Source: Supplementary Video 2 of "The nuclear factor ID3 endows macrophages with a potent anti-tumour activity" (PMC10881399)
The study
The authors ask how Kupffer cells, the resident macrophages of the liver, affect tumours, using mouse models, live imaging and culture of macrophages with tumour cells.

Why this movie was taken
Filming in the living liver was hard to quantify, so they built a two-cell culture assay. Kupffer cells sorted from mouse liver (apparently wild type; the caption gives no genotype or added drug) are mixed 5:1 with KPC-1 mouse pancreatic cancer cells and embedded in Matrigel with DMEM medium. White: anti-F4/80 antibody, labelling Kupffer cells. Magenta: membrane tdTomato (mTdT) in tumour cells. Green: a caspase-3/7 reporter that fluoresces once cleaved and bound to DNA, marking apoptotic or dying cells. Single panel, confocal; the methods give five z-planes 2.5 µm apart, every 5 min for 20 h, but this clip's clock runs from 0:00:00 to 7:58:52 (h:min:s). The magnification changes: the scale bar reads 30 µm at the start and 15 µm at the end.

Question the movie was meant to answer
How do Kupffer cells and tumour cells behave towards each other over time, and does caspase-3/7 signal appear, when and where?

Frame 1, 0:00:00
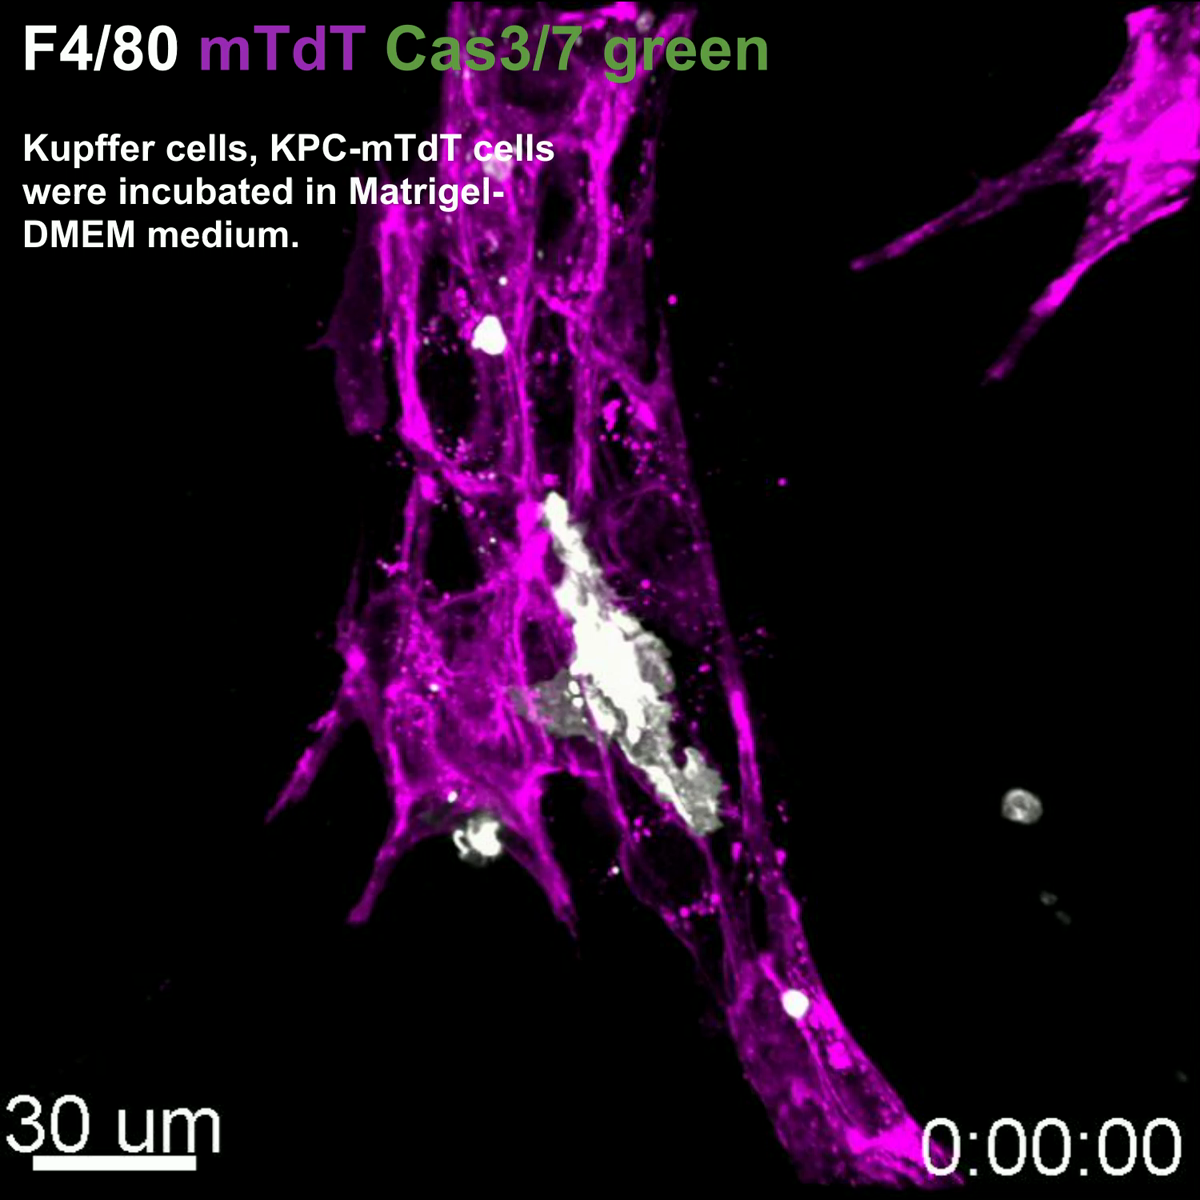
Kupffer cells normally line the liver sinusoids, where they catch and engulf particles, microbes, dying cells and sometimes circulating tumour cells. Here they share a basement-membrane gel with KPC-1 pancreatic cancer cells, without blood flow or other liver cell types. The assay asks whether contact alone leads to tumour-cell death or engulfment. Order will matter: caspase-3/7 activity before uptake would suggest clearance of a cell already dying, whereas uptake first would suggest that a living cell was attacked.

At the start the tumour cells look viable. Membrane tdTomato outlines elongated cells joined into a strand, with tapered protrusions reaching into the matrix, and no caspase-3/7 signal is evident. Small tdTomato-positive specks in and around the strand are probably endosomes, shed vesicles or membrane debris, so they are not by themselves evidence of killing.

The Kupffer cells are already in contact. One F4/80-positive mass, about 70 µm long, lies along the strand with ruffled, thin edges, as an adherent macrophage would; at that length it may be more than one cell. Smaller, compact F4/80-bright bodies on the strand could be rounded macrophages or fragments, and a rounder, dimmer one sits apart in the gel. A single time point cannot show whether any tumour material has been engulfed.

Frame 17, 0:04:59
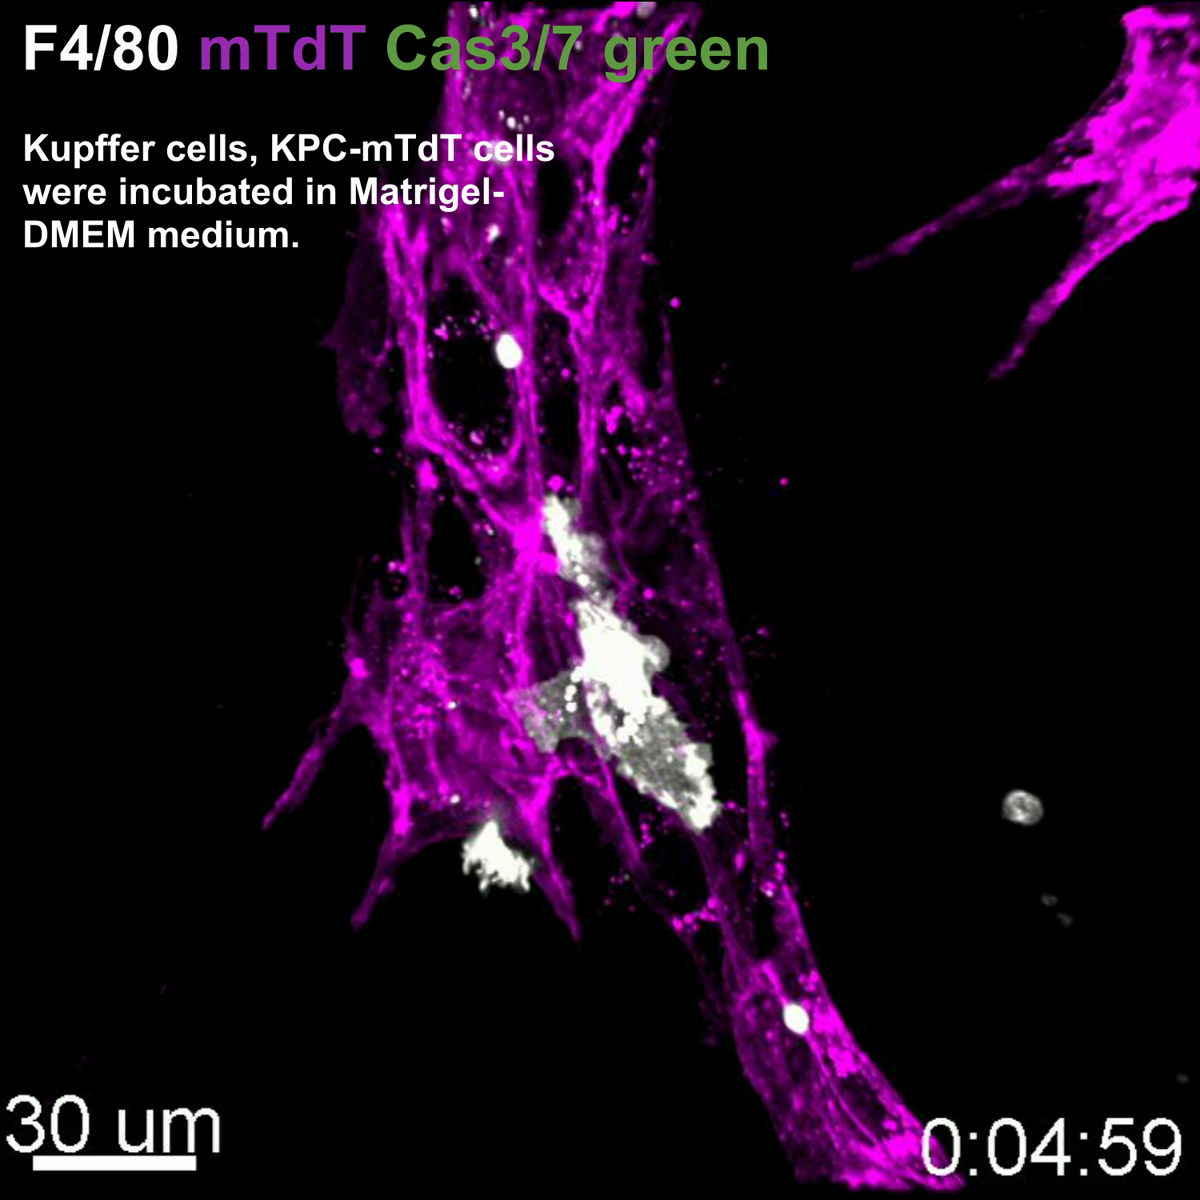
The Kupffer cells are alive and remodelling their edges quickly, while the tumour cells they touch stay largely in place. Within this single five-minute step, the lower part of the large F4/80-positive mass flattens from a narrow ridge with a notched tip into a broader, thinner sheet. Its upper arm dims and nearly separates from the main body, through retraction, parting of two touching macrophages or a shift out of the imaged planes. Such rapid ruffling and spreading is typical of actin-driven surface probing by macrophages.

The compact body between two tumour protrusions expands into a frilled shape about 12 µm across, so it is probably an active macrophage rather than a fragment. The smooth, bright bodies on the strand shift by only a few micrometres, and the isolated dim one in the gel barely changes.

Tumour membranes remain continuous, with protrusions still extended and no evident caspase-3/7 signal. So far this is contact and probing, without clear uptake or death.

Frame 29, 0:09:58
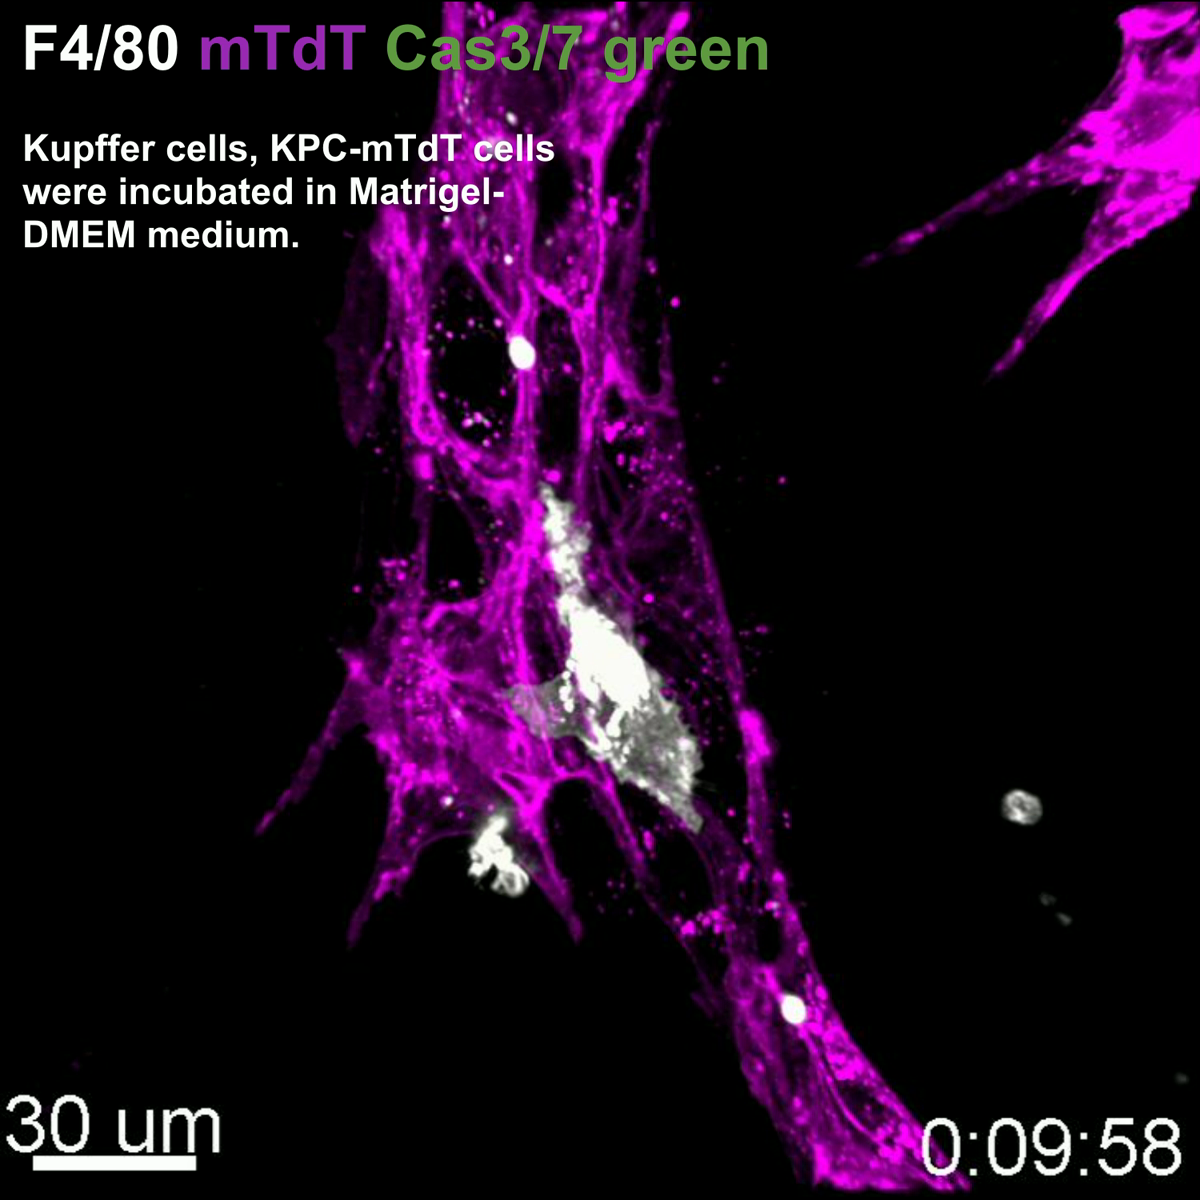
The large Kupffer cell mass keeps reshaping its edges without leaving the tumour strand. Its upper arm is again joined to the main body by a bright F4/80-positive bridge, which weakens the idea that two macrophages were parting; a temporary thinning or focus change now fits better, though the mass could still be two cells in contact. The thick ridge at its lower end has flattened into a thin, serrated sheet, and a rounded bulge on its flank has gone, consistent with fast actin-driven ruffling. Bright beads within the mass may be endosomes carrying internalised antibody, or membrane folds.

The compact macrophage between the tumour protrusions has pulled in its frill and formed a looped end. This could be a ruffle or an engulfing cup, but no tdTomato is evident inside.

Tumour cells are also active, shifting internal membranes and thickening locally along the strand's border. Their outlines remain continuous, with no caspase-3/7 signal, so contact has not yet produced visible death.

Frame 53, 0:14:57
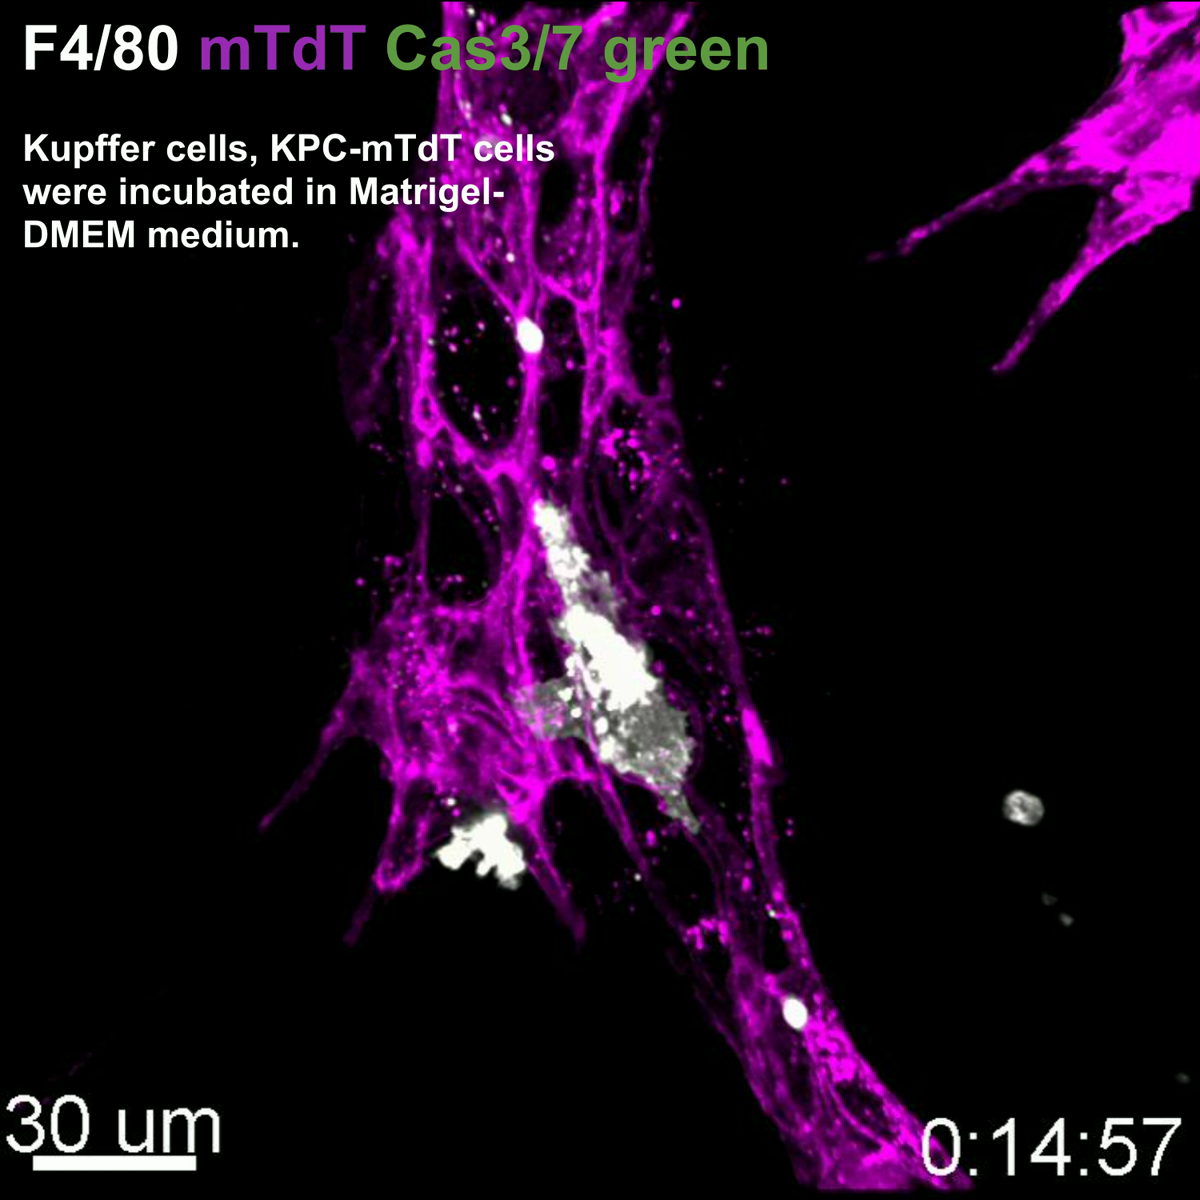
The smaller Kupffer cell is now the most active one. In five minutes it spreads from a narrow, looped shape into a strongly F4/80-positive, lobed body about 16 µm across, reaching toward the tumour protrusion beside it. Its looped end has gone and no tdTomato is evident inside, so the loop was more likely a passing ruffle than an engulfing cup, though saturated F4/80 signal could hide a small piece of tumour membrane.

The tumour protrusion it approaches has widened into a membrane-outlined loop near its end. This could be the tumour cell's own ruffling or a response to the macrophage; one step cannot separate these.

The large Kupffer cell mass stays anchored on the strand. It puts out a thin veil beside its upper arm while its lower sheet narrows to a short tail, so it is redistributing its edges rather than migrating. Tumour outlines remain continuous without caspase-3/7 signal, so contact still shows no visible killing.

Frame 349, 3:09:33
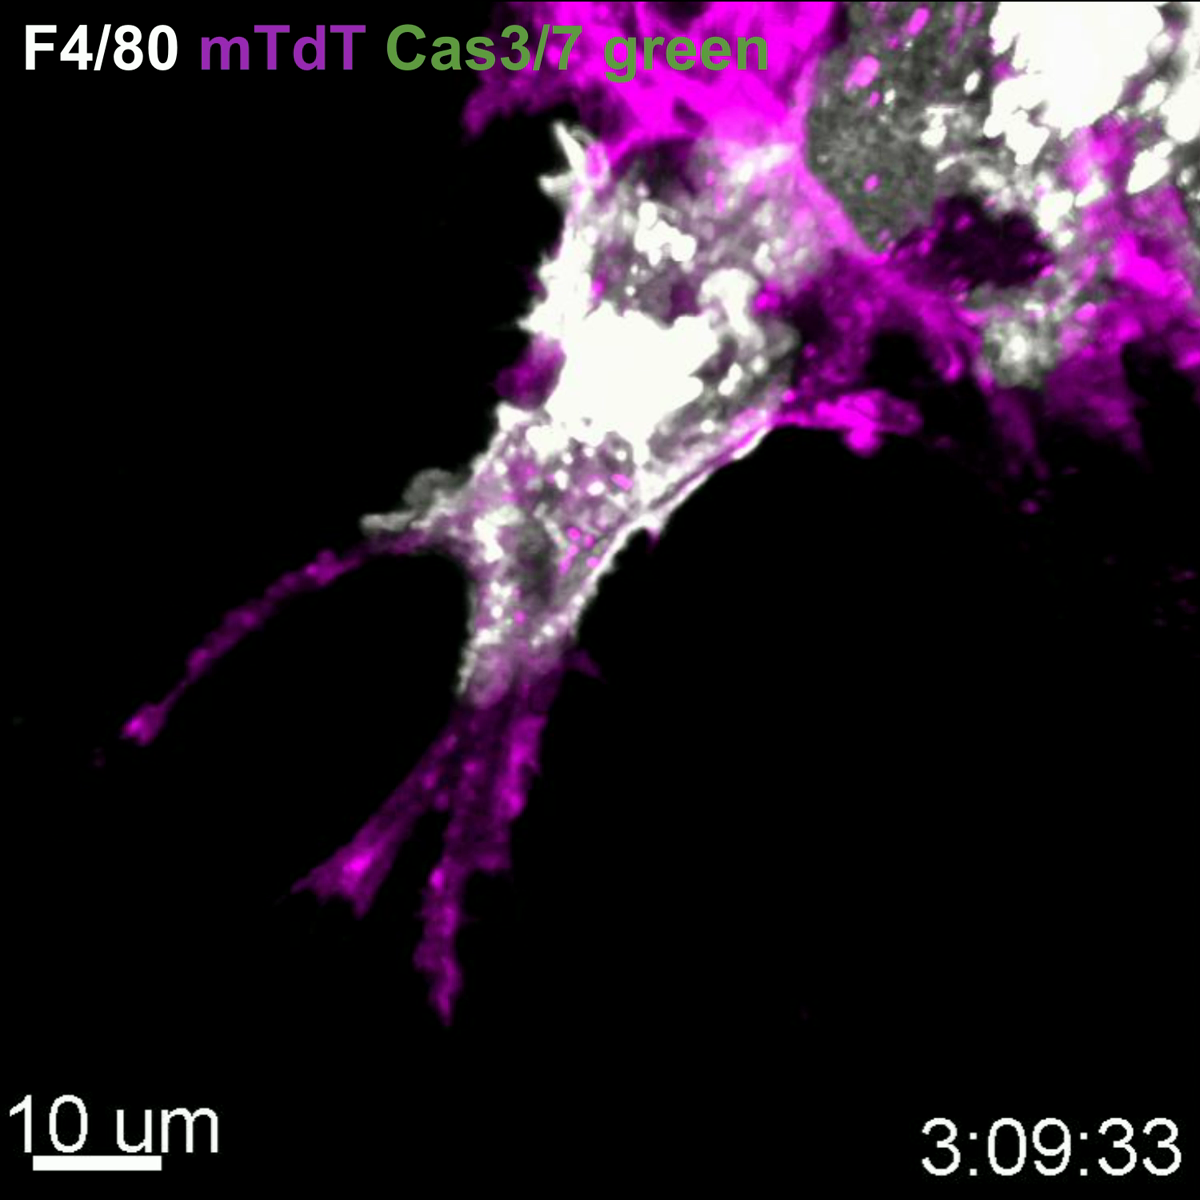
The small Kupffer cell between the tumour protrusions has climbed onto one of them and spread over the tumour cell's outer end. It can be followed without a break, because the closer view opens directly on it at 0:29:55. By then it has stretched from a lobed body into a ring about 27 µm wide around a thin central window. By 1:14:49 it has put a lobe onto the protrusion, and from 2:24:39 to 3:09:33 it lengthens from roughly 30 to 45 µm: its dense body stays put while thin F4/80-positive sheets advance along the protrusion and toward the tumour strand.

A few tdTomato specks lie in the ring's window from 0:29:55, and micrometre-sized specks later become more numerous within the outer sheet. They may be bitten-off tumour membrane in phagosomes (trogocytosis), or tumour vesicles lying beneath the thin macrophage; planes 2.5 µm apart cannot settle which.

The tumour cell is still responsive. It sends out new side branches from 0:34:54, and the covered protrusion lengthens and forks. A neighbouring protrusion about 30 µm long collapses to a short stub, mostly within the last 15 minutes; macrophage traction or normal protrusion turnover could explain that. No caspase-3/7-positive nucleus is visible, so any uptake here would precede detectable apoptosis.

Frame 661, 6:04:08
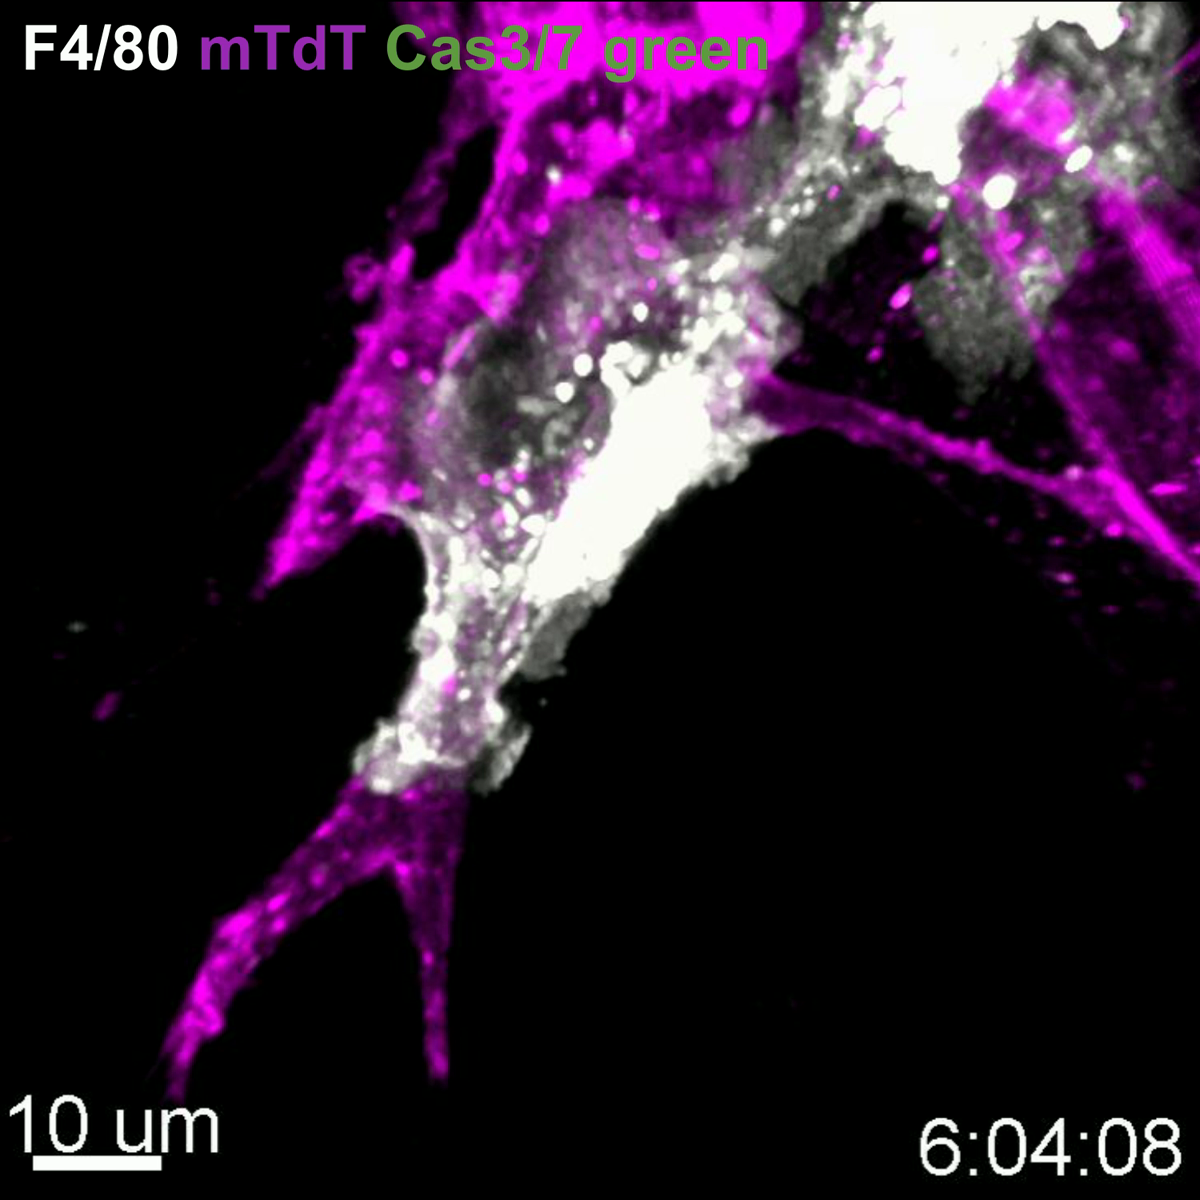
After six hours of contact, the tumour cell is covered but not killed. The Kupffer cell's dense F4/80-positive body has moved onto the tumour cell's flank, while thin sheets form a ruffled collar just behind the fork. Beneath them, tdTomato still outlines a continuous border, so the macrophage is spread over an intact cell rather than enclosing it.

The tumour cell keeps growing. The fork's left branch has lengthened markedly, and the former side stub is now a process of about 35 µm that appears to reach a neighbouring tumour cell. A thin side protrusion has gone, leaving a tdTomato speck near its old tip, probably shed membrane.

Many specks lie within the tumour outline and may be its own vesicles. A few along the flank lie beyond that border but overlap F4/80; these are better candidates for nibbled membrane (trogocytosis), though retraction fibres remain possible. Shown alone, the caspase-3/7 reporter gives only two pinpoints about 1–2 µm across toward the tumour strand and no positive nucleus, so any nibbling so far appears sublethal.

